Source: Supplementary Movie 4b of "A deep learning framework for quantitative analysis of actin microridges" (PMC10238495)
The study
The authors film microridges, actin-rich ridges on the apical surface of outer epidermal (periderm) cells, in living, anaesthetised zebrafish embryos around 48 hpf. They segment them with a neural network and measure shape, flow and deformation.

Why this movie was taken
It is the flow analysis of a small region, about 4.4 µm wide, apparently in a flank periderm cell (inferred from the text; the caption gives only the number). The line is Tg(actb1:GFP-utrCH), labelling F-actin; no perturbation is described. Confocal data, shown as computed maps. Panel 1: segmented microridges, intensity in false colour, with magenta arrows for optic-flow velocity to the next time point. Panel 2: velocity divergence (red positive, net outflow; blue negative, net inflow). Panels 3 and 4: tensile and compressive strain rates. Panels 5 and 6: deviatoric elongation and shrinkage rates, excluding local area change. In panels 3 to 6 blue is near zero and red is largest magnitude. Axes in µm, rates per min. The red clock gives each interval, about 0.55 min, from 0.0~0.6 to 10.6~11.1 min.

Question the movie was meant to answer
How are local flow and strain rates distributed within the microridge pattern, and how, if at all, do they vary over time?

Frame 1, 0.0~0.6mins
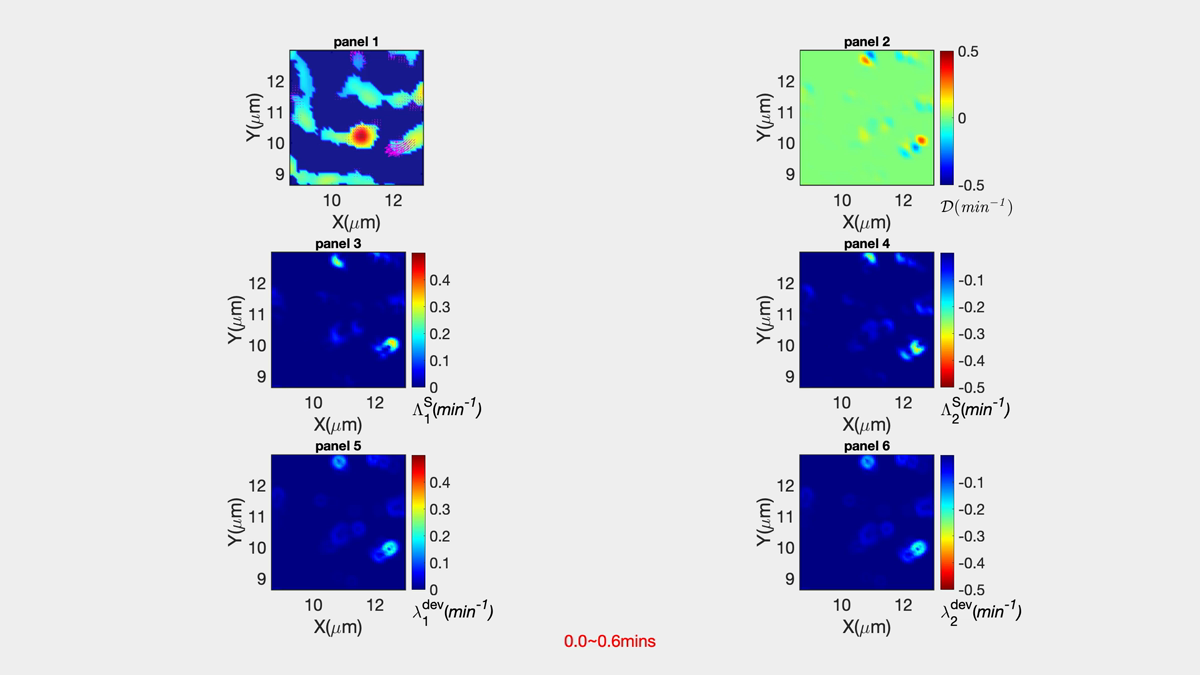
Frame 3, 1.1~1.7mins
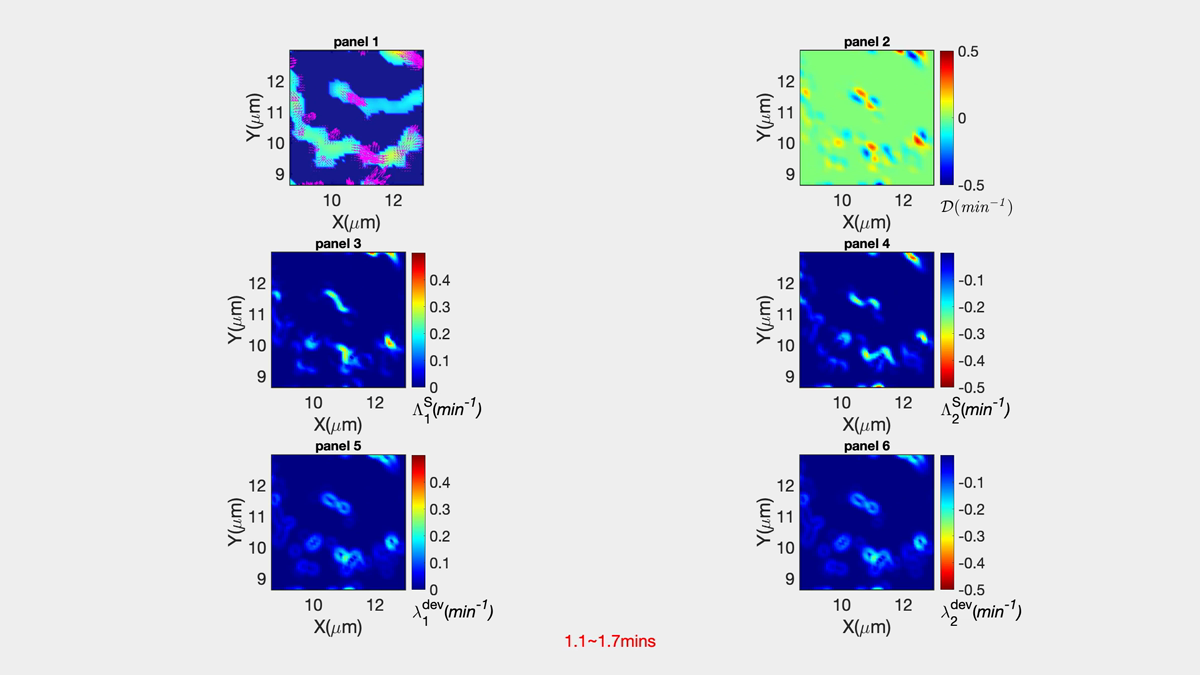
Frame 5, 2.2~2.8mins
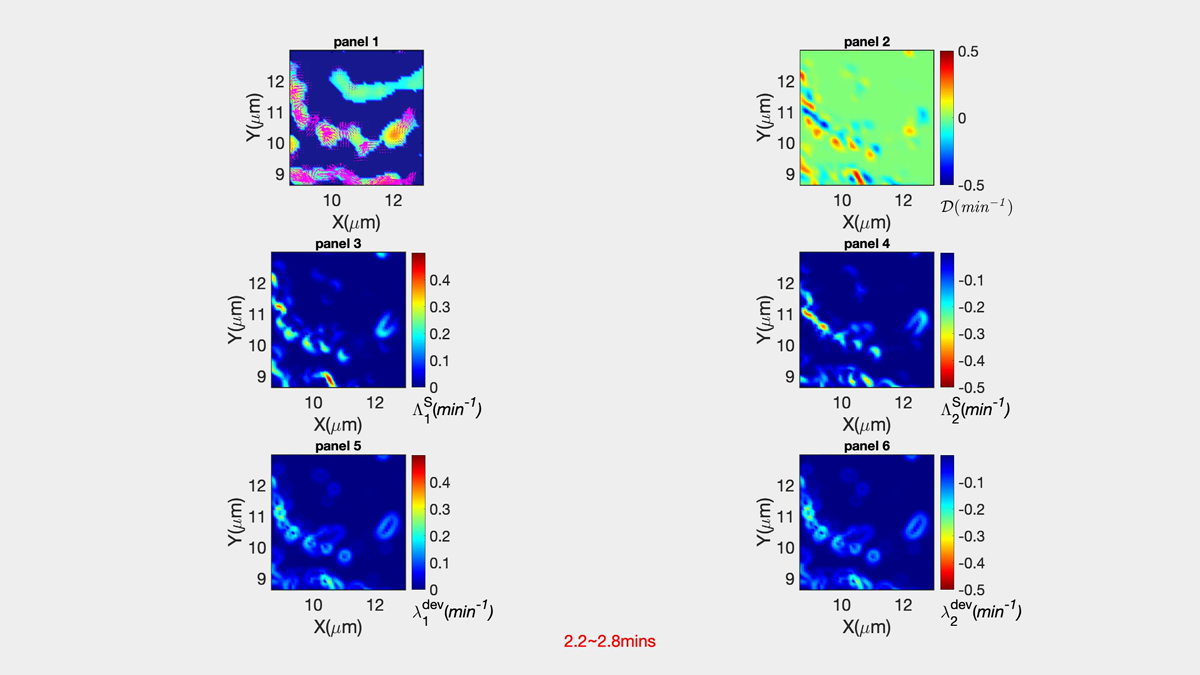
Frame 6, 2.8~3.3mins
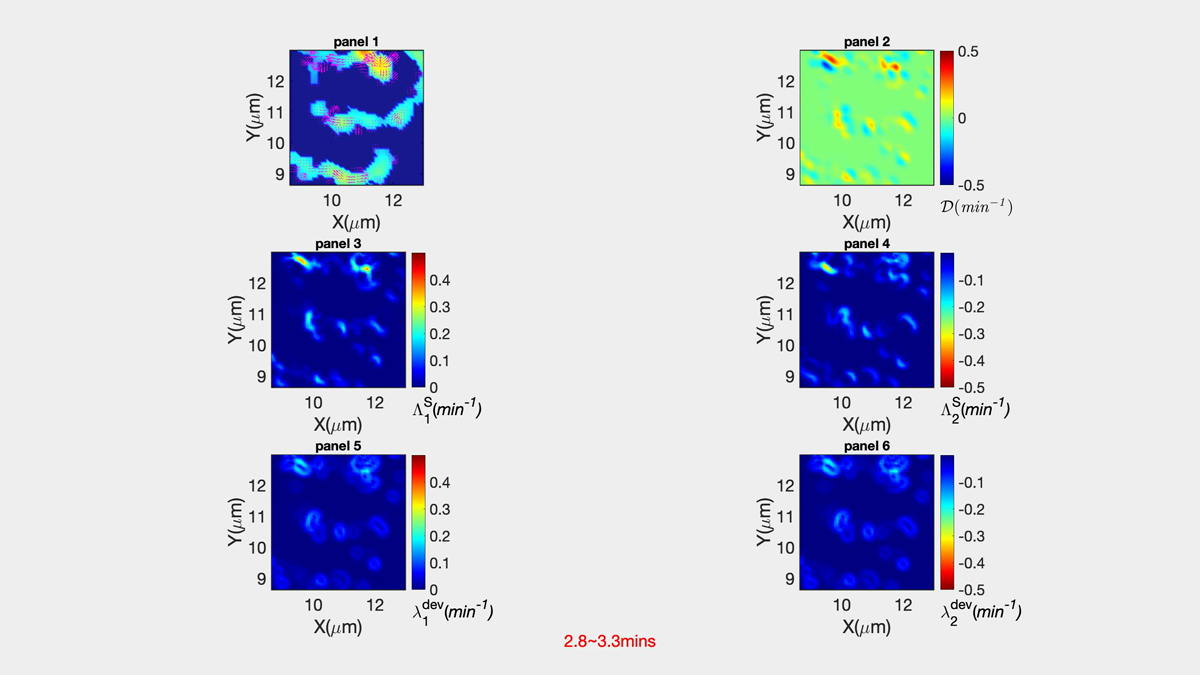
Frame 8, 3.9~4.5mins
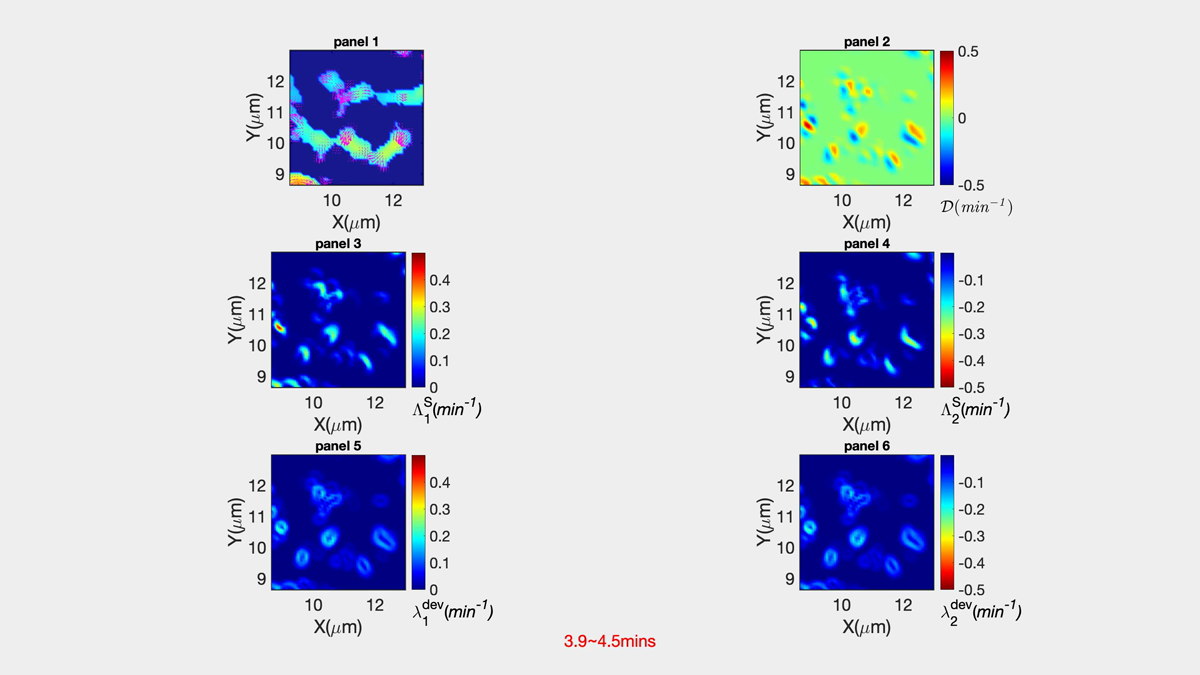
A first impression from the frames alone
Hot spots look like small patches of moving actin against a still background, not separate sites of stretch and compression. Seen: isolated spots repeatedly combine paired outflow and inflow, crescents in the tensile and compressive maps, and a closed ring or oval, often with a weak centre, in both deviatoric maps at the same place. The two deviatoric maps look like copies. Established mathematics: in two dimensions the deviatoric rates are equal and opposite, so panels 5 and 6 carry the same information. A smooth, one-directional velocity bump gives a divergence dipole, a stretch crescent behind, a compression crescent ahead, a deviatoric ring with zero at its centre, and a deviatoric peak about half the peak strain. Inference: one mechanism would explain the paired signs, the rings and the lower deviatoric rates, which my notes read partly as local area change. The simplest biological unit would be a swelling, tip or peg displaced a little along or across its ridge while its neighbours stay put. The similar spot sizes may instead reflect the optic-flow smoothing window, so submicrometre localisation need not be an actin length scale.

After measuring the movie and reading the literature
Paired strain spots likely a calculation slip
The paired stretch-and-squeeze spots in these actin-ridge maps lie along the same 45-degree diagonal in 91 of 101 cases, whichever way the flow points, which is what results if the vertical velocity was used for both velocity components, so these maps cannot show patches of moving actin.

Microridges are actin ridges on zebrafish skin cells; this movie is meant to show where their pattern stretches or contracts. The first reader saw hot spots as outflow/inflow pairs with crescents and rings and proposed that each is a small patch of actin moving one way.

Two limits come first. I did not see the authors' flow code, so the cause below is inferred; and it covers two movies, one cell each.

The appearance is real. With colours turned back into numbers, the two deviatoric maps mirror each other. In 101 isolated spots the lobes are balanced and the deviatoric peak is 0.55 of the strain peak, near a one-directional bump (0.51) and unlike random flow (0.70). The weak centre is less consistent than described: below half the peak in 39% of spots.

Direction decides the biology. A moving patch should give a pair along its motion. Instead 91 of 101 pairs lie at 30-75 degrees, as do 278 of 322 in the yolk movie 3b. Flow recomputed from the matching image movies 4a and 3a agrees with the pair axis only at chance: 25 of 91 and 74 of 307 within 22.5 degrees.

A simple slip fits: vertical velocity used for both components. That field beats true divergence in 18 of 18 and 40 of 40 frames, with median r 0.45 against 0.20 and 0.62 against 0.31; wrong frames give about 0. The sign of vertical velocity predicts which lobe is inflow in 75 of 81 and 233 of 273 diagonal spots, while horizontal velocity is at chance, 41 of 81 and 136 of 273. Correctly computed divergence shows no axis lock. Against this, the 4b deviatoric map alone does not favour the slip (r 0.41, against 0.44 for the true field), and the matches are moderate because the images came from rendered video.

The source paper defines divergence with both components. Its Fig. 5e, from the same cell and interval as movie 3b frame 1, shows a different map by eye: region 2 is a single outflow spot there and a diagonal pair in the movie. Its two deviatoric panels also differ where they should mirror each other. Supplementary Figs 4 and 5 are averages and do not tell whether they are affected.

So the reader was right that paired lobes are not separate sites and that the maps look like one-directional bumps. The single direction most likely comes from calculation, not actin. Spot shape is no evidence of motion either, since recomputed flow from shuffled frames gives nearly the same spot statistics. The strain maps in 3b and 4b should be recomputed before biological reading.

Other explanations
(a) Real actin patches moving against a still background explain the map form (first reader), about 4%. For: bump geometry fits. Needed test, dipole axis follows flow: failed; the axis lies within 22.5 degrees of recomputed flow in 25 of 91 and 74 of 307 spots, against 25% by chance. Patches may still move; these maps cannot show it.
(b) Separate sites of stretch and compression (paper's reading) as shown in these panels, about 2%. Near-isotropic pixels are almost absent (0.8%), yet in the recomputed true field 67-68% of the strongest-divergence pixels have both principal rates of one sign. Real convergence or divergence may exist but is not displayed.
(c) Real anisotropy or drift along 45 degrees, about 1%. For: recomputed flow at 4b spots is not perfectly isotropic (10,13,27,20,14,7 per 30 degrees). Against: 3b nearly flat (37,51,63,60,51,45); two cells share the same axis; mirrored input leaves the (v_y,v_y) axis at 46-48 degrees.
(d) Smoothing window. Affects spot size (recomputed pole separation 0.46 to 0.59 µm in 3b, 0.40 to 0.47 µm in 4b for window sigma 0.7 to 3 px) but does not lock the axis in the true field; at 3 px in 4b concentration is still only 0.16. Growth was weaker than the window, so the window is not the whole cause of spot size.
(e) Optic flow beyond its valid range, an additional problem: successive masks overlap little (median IoU 0.25 in 4b, 0.41 in 3b), and in the recomputed flow shuffled frame order gives nearly the same spot statistics.

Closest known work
PMC10238495 (source, opened): nearest. Same maps, read as source/sink and tensile/compressive sites; does not report the axis lock or the mismatch with Fig. 5e. What is left as new is only this error diagnosis for movies 3b and 4b, not biology.
PMC10058884 (opened): standard Lucas-Kanade assumes small motion and fails at large displacement; same general caution, different field, nothing on a duplicated component.
PMC4309568 (not opened; abstract): live changes in microridge length and branching; no strain maps in the abstract.
PMC6704121, PMC7535935 (not opened; abstracts): microridge structure and keratin control; no flow analysis in the abstracts.

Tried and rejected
Two-frame differences matched weakly (best r 0.11-0.32), though (v_y,v_y) was the best candidate in all 20 setting rows. A three-frame central difference raised the match to 0.45 and 0.61; (v_y,v_y) led in all 14 displayed top settings. Speed magnitude and swapped axes fitted worse; sign-flipped versions too. Reading rigid shifts (0.55 µm per interval in 4b) as true displacement was dropped: neighbouring frames match at 0.70, distant ones at 0.54-0.57. Particle tracking of swellings, the reader's last check, was not done.

